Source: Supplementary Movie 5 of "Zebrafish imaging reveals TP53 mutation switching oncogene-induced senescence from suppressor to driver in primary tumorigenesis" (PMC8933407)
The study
The authors use the skin of living zebrafish larvae as a model epithelium. They introduce a few cells carrying cancer-associated mutations among normal cells, by mosaic plasmid expression, and follow the behaviour of both, including cellular senescence (lasting cell-cycle arrest).

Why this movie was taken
It is part of the live imaging with a senescence reporter line, Tg(cdkn2a/b-hs:Achilles). Achilles, a fast-maturing YFP variant with a nuclear localisation signal, reports cdkn2a/b expression (green). Cells carrying both RasG12V and TP53R175H also express mCherry (magenta); normal cells have no magenta label. Green and magenta overlap looks white. Single panel, confocal, larvae stated as 29-32 h post-fertilisation, immobilised in agarose. The methods give 40-50 z slices per time point and one time point every 20 min; no clock is visible in the frames supplied, and the file's frame count does not clearly match that interval. Scale bar 20 µm.

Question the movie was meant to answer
Does the cdkn2a/b reporter signal change over the recording, and if so, in which cells, magenta or unlabelled, and where within them?

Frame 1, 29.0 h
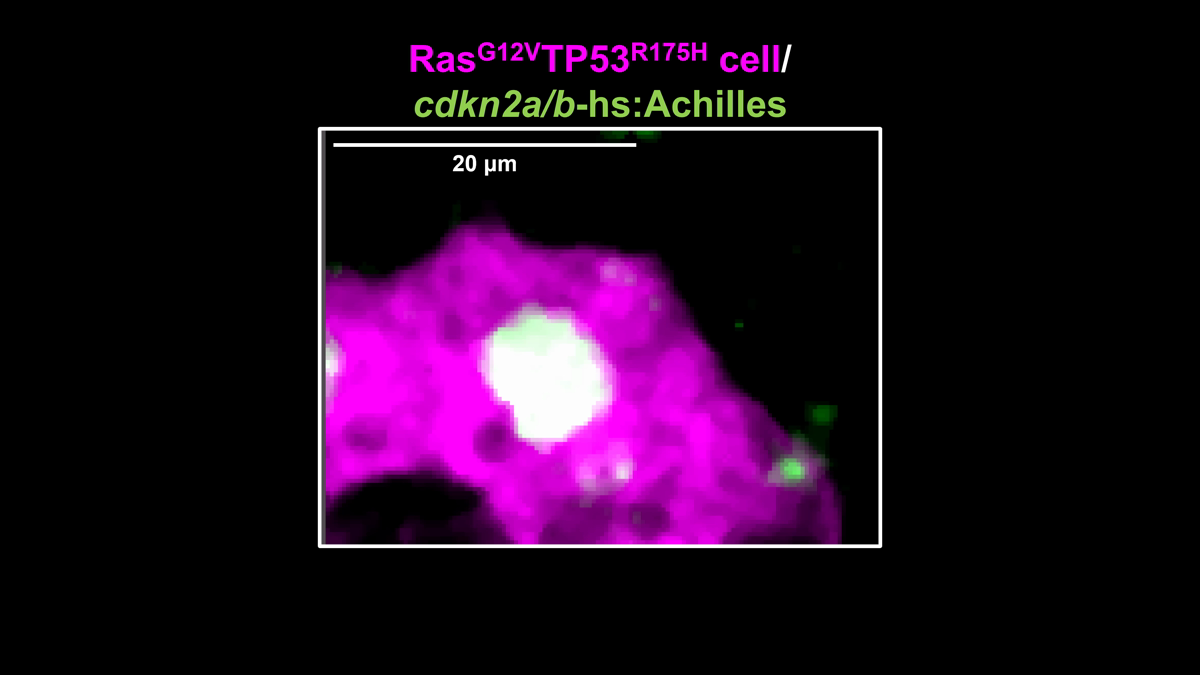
The system is the skin of a living zebrafish larva, a thin epithelium in which a mutant cell sits among normal neighbours that carry no label and so appear dark. RasG12V drives constant growth signalling, while TP53R175H compromises p53, one of the brakes on damaged or overstimulated cells. From other work, oncogenic Ras can still engage a second brake: Cdkn2a/b-type inhibitors block CDK4/6, keep Rb active and hold cells in G1, a route to senescence. The reporter reads activity of cdkn2a/b regulatory sequence, and its localisation signal should concentrate Achilles in nuclei. It does not by itself prove arrest.

The mutant cell has already switched the reporter on: strong Achilles signal overlaps mCherry in a compact body about 9 µm across, the size and place of a nucleus. Another signal, cut off by the field edge, may be a second nucleus. mCherry fills the broad cytoplasm except for small round gaps, probably vacuoles or vesicles. The surrounding unlabelled territory shows no comparable nuclear signal, only faint specks. Brighter Achilles puncta lie in the cytoplasm and at the cell margin, one beside a weaker spot just outside; these could be reporter-containing vesicles, fragments or autofluorescence. Because the nucleus looks saturated, further induction there could be hidden.

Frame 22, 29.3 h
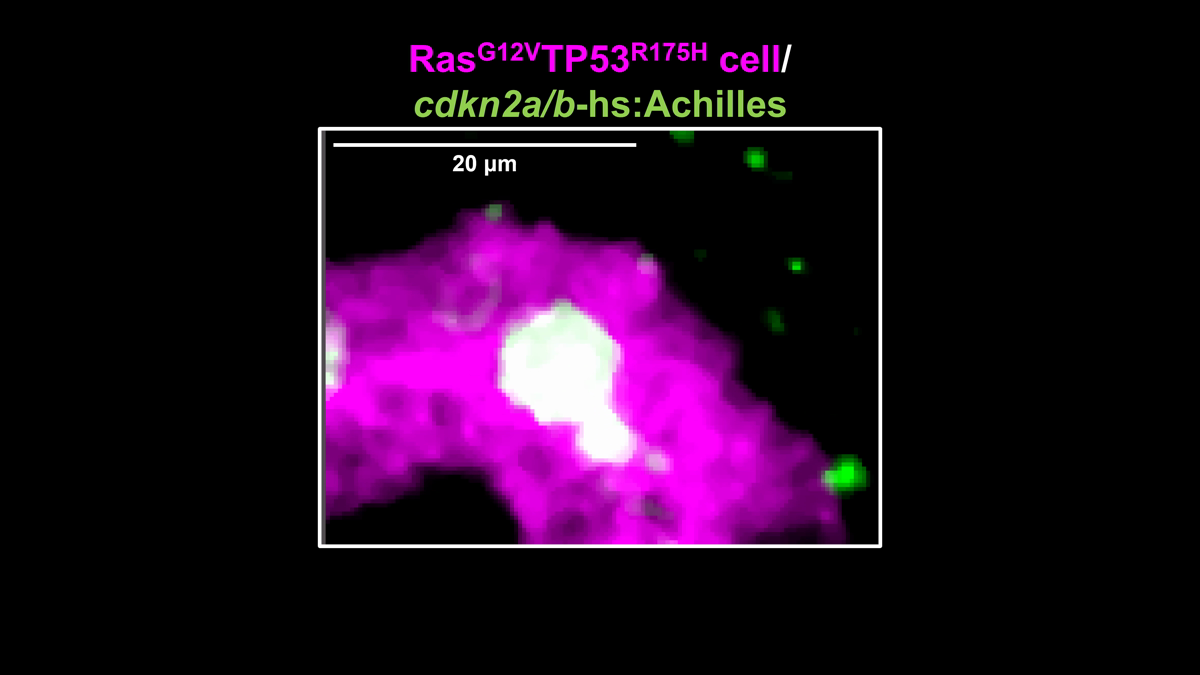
The mutant cell keeps cdkn2a/b regulatory activity high, and what changes is where its Achilles sits. The nucleus, still saturated and similar in size, now continues into a lobe about 3-4 µm wide on the side where small Achilles-mCherry puncta lay at 29.0 h. This could be a nuclear bulge, as oncogene-stressed nuclei often become misshapen, or a perinuclear vesicle or fragment overlapping the nucleus in depth; a single time point cannot decide. Toward the cell's outer edge, a faint Achilles rim, about 4 µm across, outlines a rounded compartment, probably the wall of a vacuole.

At the far margin, the Achilles body is larger, brighter and almost free of mCherry, so it may lie outside the cell. The unlabelled territory now holds several discrete specks, each 1-2 µm or less, far smaller than a nucleus. They look more like debris, released particles or autofluorescence than neighbours switching on the reporter.

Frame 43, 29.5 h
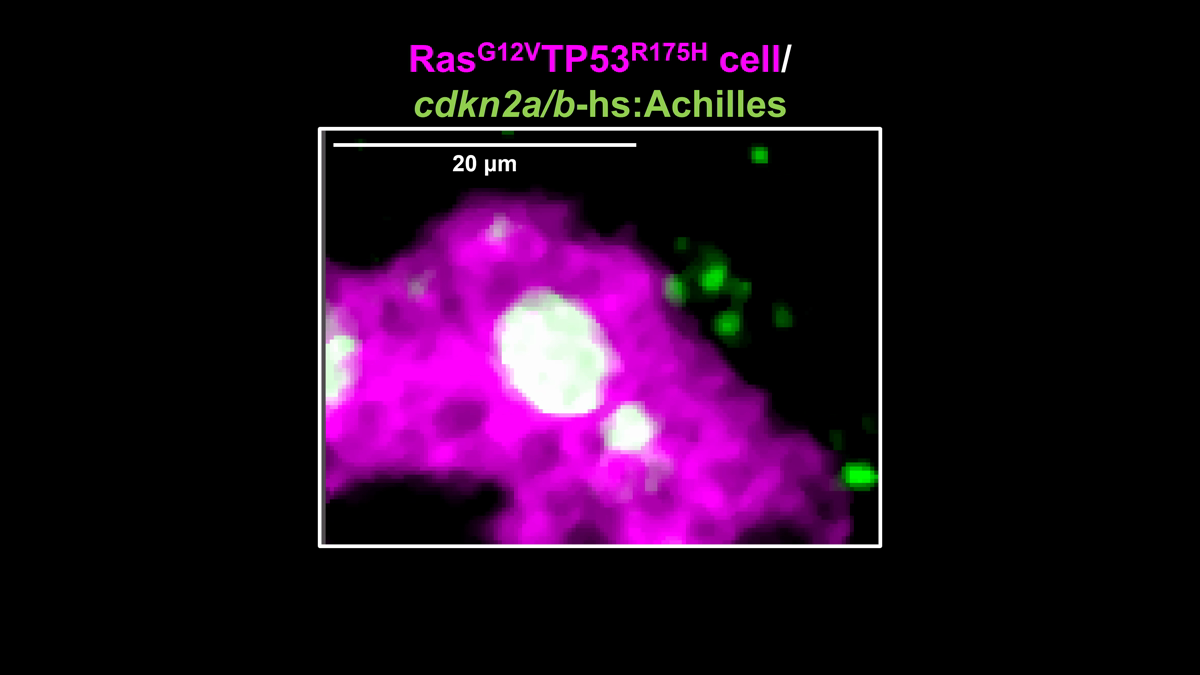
The mutant cell now holds a separate Achilles-rich body beside its nucleus. The lobe seen at 29.3 h has become a rounded body about 3.5 µm across, with mCherry-filled cytoplasm between it and a smooth, oval nucleus. This weakens the simple nuclear-bulge reading: either a bleb pinched off, or a separate body that overlapped the nucleus moved away. A micronucleus would fit, since an intact envelope could concentrate the nuclear-targeted reporter, but a vesicle or engulfed fragment is also possible without a DNA or envelope marker. The main nucleus stays near saturation, so a rise cannot be judged.

The unlabelled territory beside the cell has gained Achilles where none was visible at 29.3 h: several puncta of 1-2 µm fill a patch about 5-6 µm across, and one at the mutant margin carries some mCherry. In another recording of this reporter line, a mutant nucleus first shows Achilles as scattered specks, so this patch could be the first reporter signal in a neighbour's nucleus. Material shed by the mutant cell, or debris held by a neighbour or phagocyte, would look similar at one time point.

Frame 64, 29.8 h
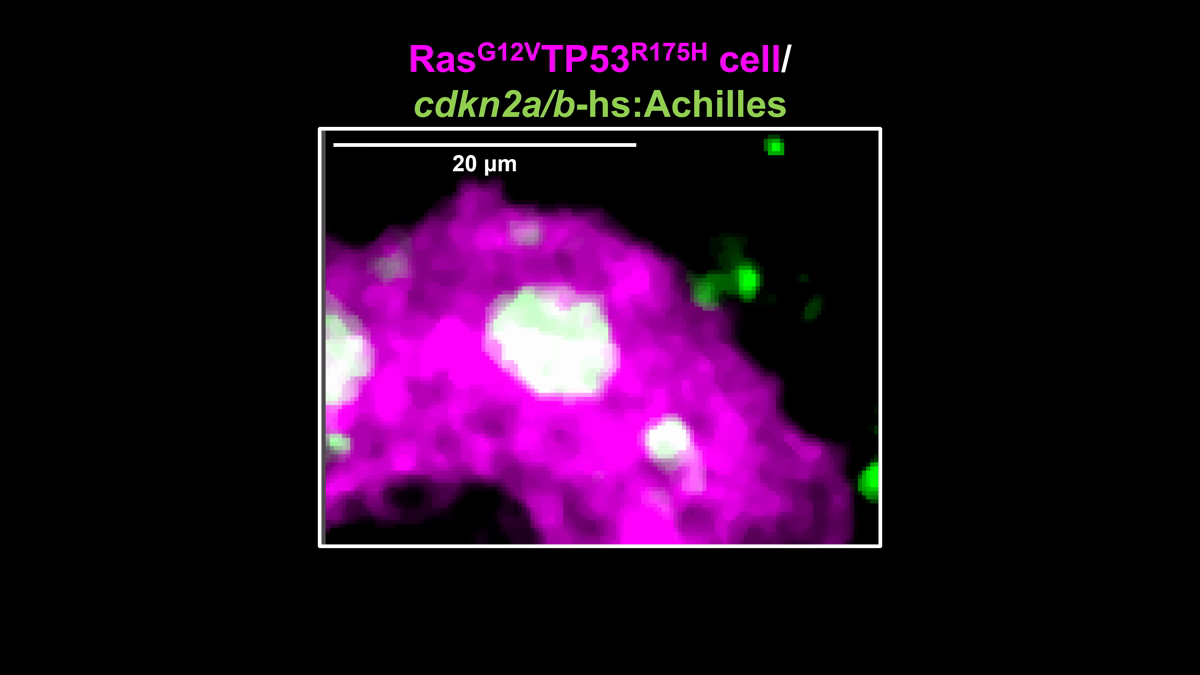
The mutant cell has carried its small Achilles-rich body clear of the main nucleus: the mCherry-filled cytoplasm between them has widened from under 1 µm to about 4 µm in one imaging step. That makes a nuclear lobe still attached by a broad neck unlikely, while a pinched-off micronucleus, an endosome or an engulfed fragment remain possible. Part of the gap may come from the nucleus itself, which stayed put and changed shape while the cell margin and body shifted together.

The nucleus has lost its smooth oval outline and has a shallow notch on its outer side, probably deformation by cytoplasm or a vesicle, or a new view of a turned nucleus. Its Achilles stays near saturation, so reporter output persists but its trend is unreadable.

Outside the cell, the puncta have drawn together into two linked spots, the inner still touching the margin. Their combined Achilles is about the same as at 29.5 h, so they have probably coalesced or shifted in depth rather than been cleared. The patch still spans about 5 µm and remains patchy, so it could be a neighbour's nucleus with weak, uneven reporter signal or an aggregate of debris.

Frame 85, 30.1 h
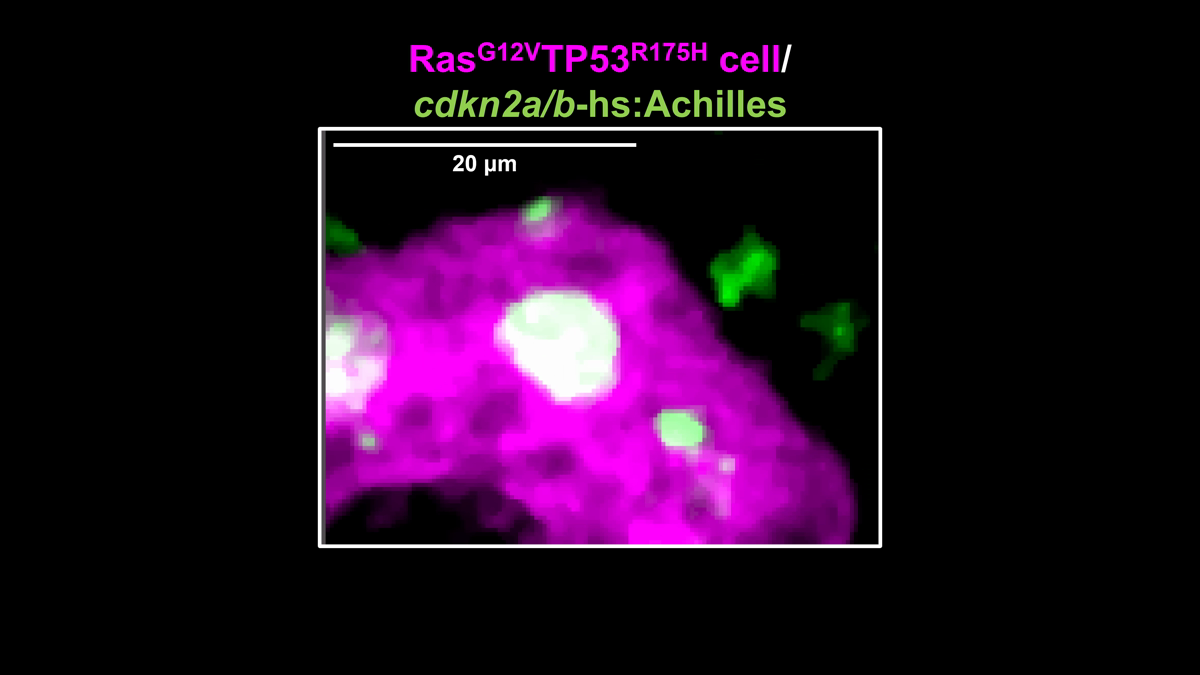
The unlabelled territory is the main site of change: its patchy Achilles has filled into one continuous, mCherry-free body about 5 µm by 4 µm, with nearly twice the total signal at 29.8 h. The body keeps the span of the earlier puncta while its interior brightens, as expected if a neighbour's nucleus is accumulating reporter. It is only about half as wide as the mutant nucleus and has an irregular outline, so gathered debris or a phagocyte remain possible. A second, much dimmer branched body lies farther out. The nearer body is now separated from the slightly retracted mutant margin.

The mutant cell keeps its nuclear cdkn2a/b output near saturation. Its small Achilles-rich body persists about as far from the nucleus as before, with Achilles now dominating mCherry. A micronucleus importing the nuclear-targeted reporter could do this, but so could a vesicle degrading its contents unequally or a shift in depth. The main nucleus is smooth again, so its notch was probably a passing deformation. More of the presumed second nucleus has entered the field. Its Achilles is patchy but its mCherry is not reduced, unlike the mCherry-poor vacuoles, so an unevenly labelled nucleus fits best.

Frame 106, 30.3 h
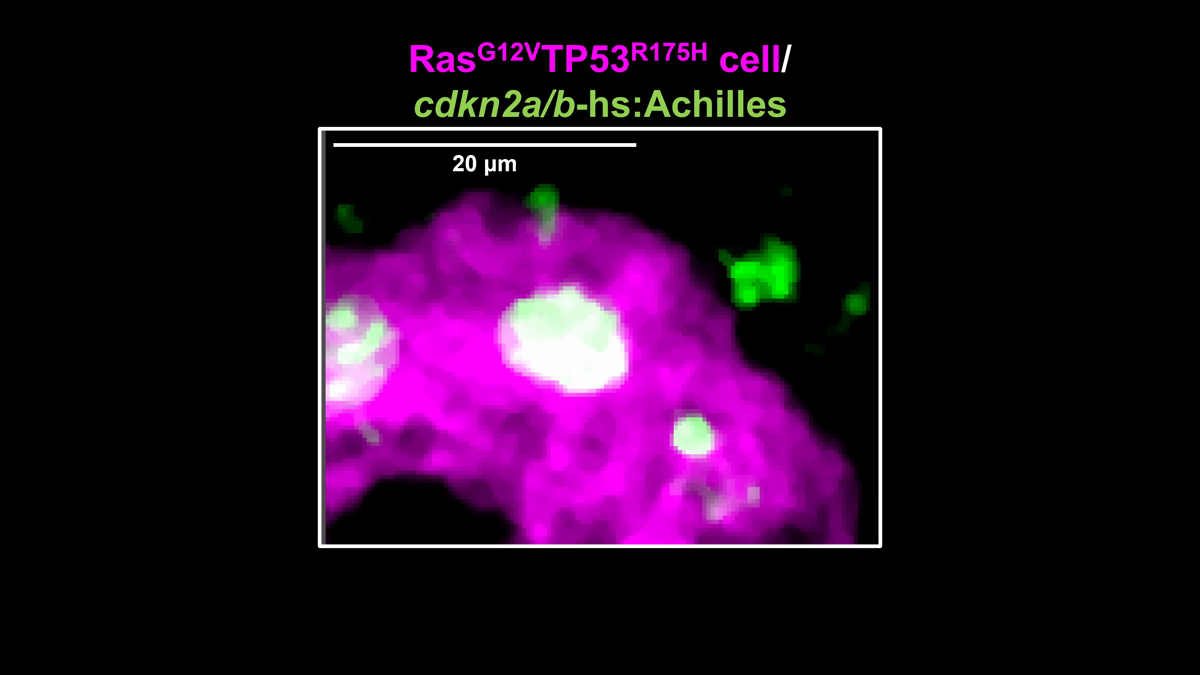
The reporter-positive body in unlabelled territory has gained about a third more Achilles since 30.1 h, while keeping a span near 5 µm and remaining free of mCherry. This is a second successive rise, which supports reporter build-up in a neighbour's nucleus, although its two-lobed shape and small size leave a phagocyte or debris possible. It has moved outward by just over 1 µm together with the adjacent mutant margin. The farther body has shrunk to a spot.

The mutant cell's nucleus still holds near-saturated Achilles. At the outer edge, a compact spot seen inside the cell at 30.1 h is now a 4 µm streak crossing the margin: an mCherry-free head lies in a notch outside and a mixed-signal tail inside. This suggests outward transfer of reporter-containing material, but a neighbour's projection pushing in, or overlap in depth, would look similar.

The small body beside the nucleus has rounded to about 3 µm and regained some mCherry relative to Achilles. That reversal weakens the unequal-degradation idea from 30.1 h and favours a shift in depth. The structure at the field edge shows a smooth, rounded boundary about 7 µm tall around Achilles clumps, with mCherry as strong as in the central cytoplasm, which suits a second nucleus with uneven reporter.

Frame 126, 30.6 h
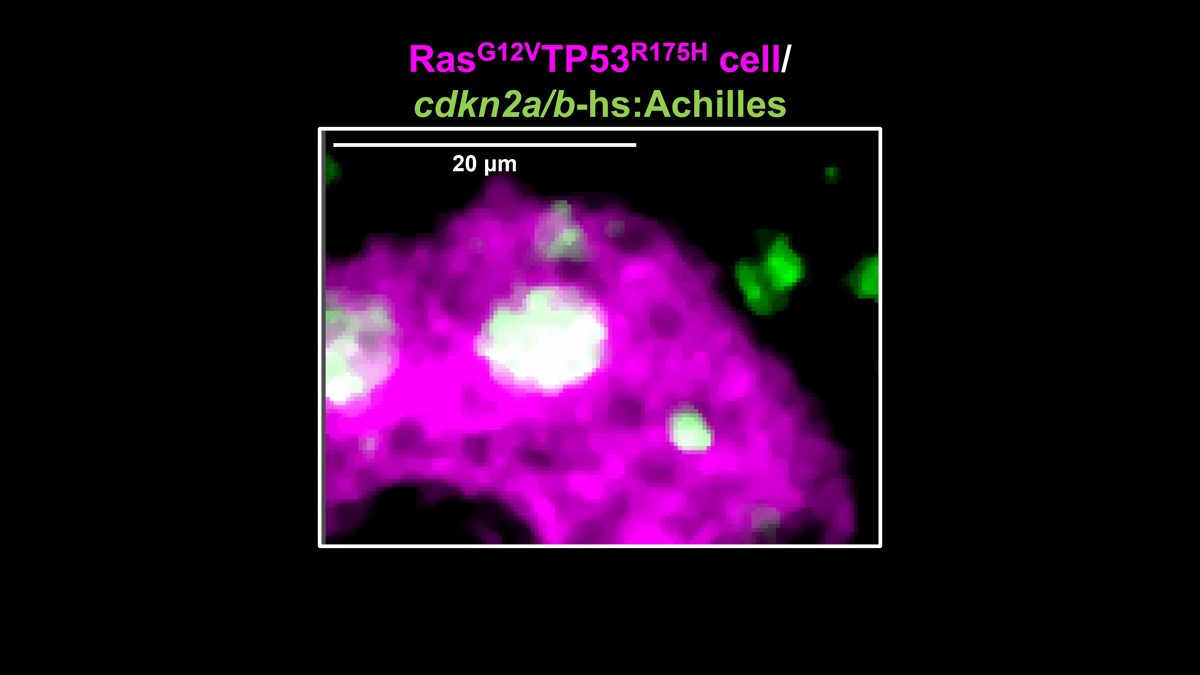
The mutant cell now contains the Achilles streak that straddled its outer edge at 30.3 h: a mixed Achilles-mCherry cluster about 3-4 µm across lies just inside the margin, with no head outside. This contradicts my suggestion of outward transfer; uptake of outside material, or the cell edge spreading over or under it, fits better. The margin has indeed advanced locally, filling its hollow beside the nearer outside body and raising a pointed protrusion elsewhere, consistent with active actin-driven spreading.

The nucleus has shifted about 1.5 µm away from the small Achilles-rich body, which barely moved, so the two are not rigidly linked. Micronucleus and engulfed fragment both remain possible. Nuclear Achilles is still mostly near saturation, so no trend can be read. The field-edge structure keeps its rounded outline and high mCherry while its Achilles clumps rearrange, compatible with uneven reporter in a second nucleus.

Outside, the mCherry-free body has lost about a quarter of its Achilles and a dim cleft divides it into two lobes, while a second body reappears at the field edge. One fall after two rises may be a turn or a depth shift. It interrupts the build-up but does not exclude a neighbour's nucleus.

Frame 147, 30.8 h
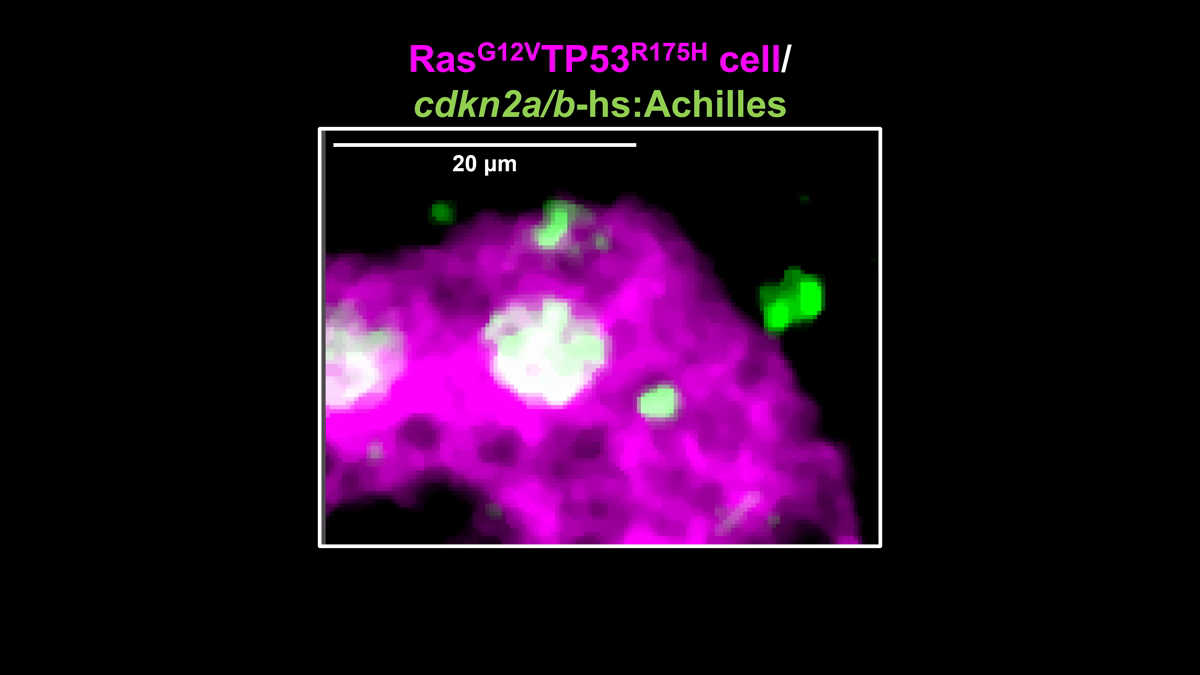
The mutant cell's main nucleus has lost its even Achilles fill: mCherry-filled clefts now cut into its outer side and one small lobe surrounds a gap, though its overall size is almost unchanged. Cytoplasm or vesicles may be indenting the envelope, or Achilles may be unevenly spread inside. In another recording of this line, a mutant nucleus is patchy for hours, so patchiness alone does not mean fragmentation. Over half of this nucleus is still at the top of the display range, compared with about three-quarters at 30.3 h.

The small Achilles-rich body has moved about 3 µm, closing roughly half its distance to the nucleus. This back-and-forth suits active transport or cytoplasmic flow, and mCherry has again fallen relative to Achilles within it.

The cell has withdrawn a pointed protrusion by nearly 3 µm. The edge cluster now reaches the margin, so its uptake is uncertain. In the unlabelled territory, the Achilles body has brightened again, compacted slightly, and touches the mutant margin without gaining mCherry. This recovery favours a persistent reporter-positive structure, possibly a neighbour's nucleus, over dispersing debris, but a mobile phagocyte could still explain it.

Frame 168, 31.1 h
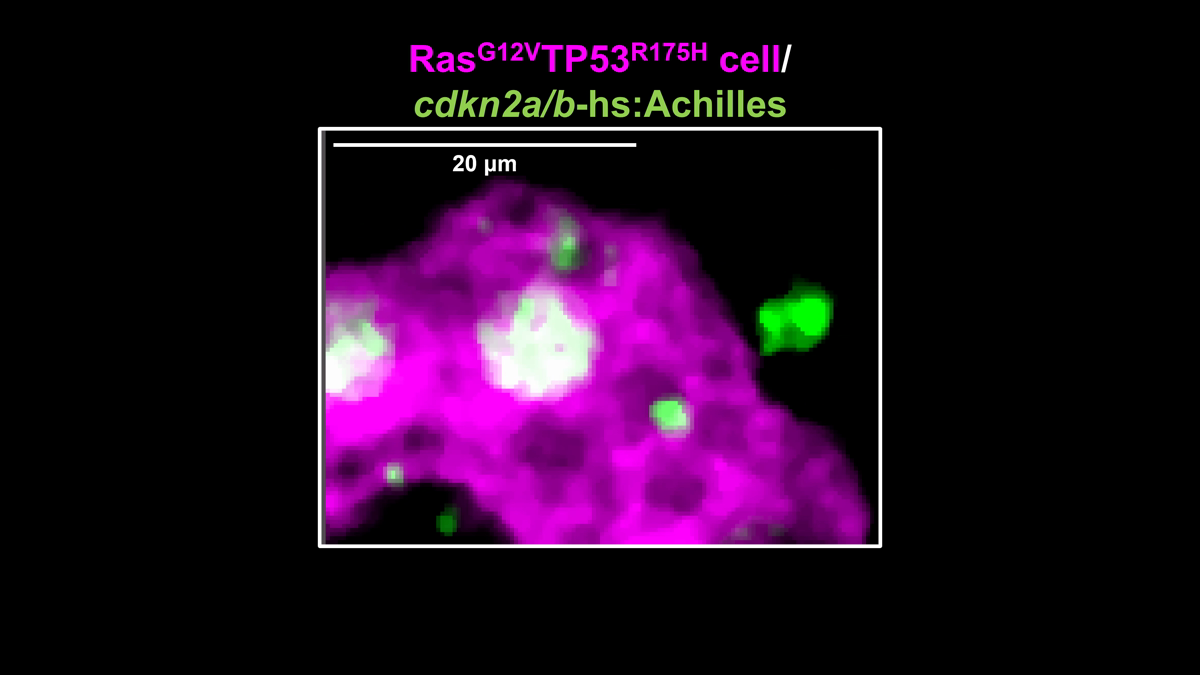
The reporter-positive body in unlabelled territory is now the brightest it has been, with about 2.5 times the Achilles of the puncta that occupied this patch at 29.5 h. It still spans about 5 µm and lacks mCherry. A neighbour's nucleus accumulating reporter would behave this way, though its two lobes and shifting outline keep a phagocyte or debris open.

The mutant cell has pushed its outer margin forward by about 2 µm, enclosing ground where an Achilles spot lay at 30.8 h. That spot is no longer outside, and a faint one now lies inside the advancing edge. The neighbouring edge cluster also sits deeper and is dimmer. This revives the uptake reading, with the cell spreading around or over reporter-bearing debris, though overlap in depth could mimic it.

Several rounded mCherry-poor compartments of about 3-4 µm now stand out in the cytoplasm. They are probably vacuoles; oncogenic Ras can produce them through macropinocytosis (PMC7948989), but their origin is not shown. The small Achilles-rich body lies beside one, about 4-5 µm from the nucleus. The nucleus has mostly closed its clefts, so they were not progressive fragmentation, but only about half of it is now at the display ceiling.

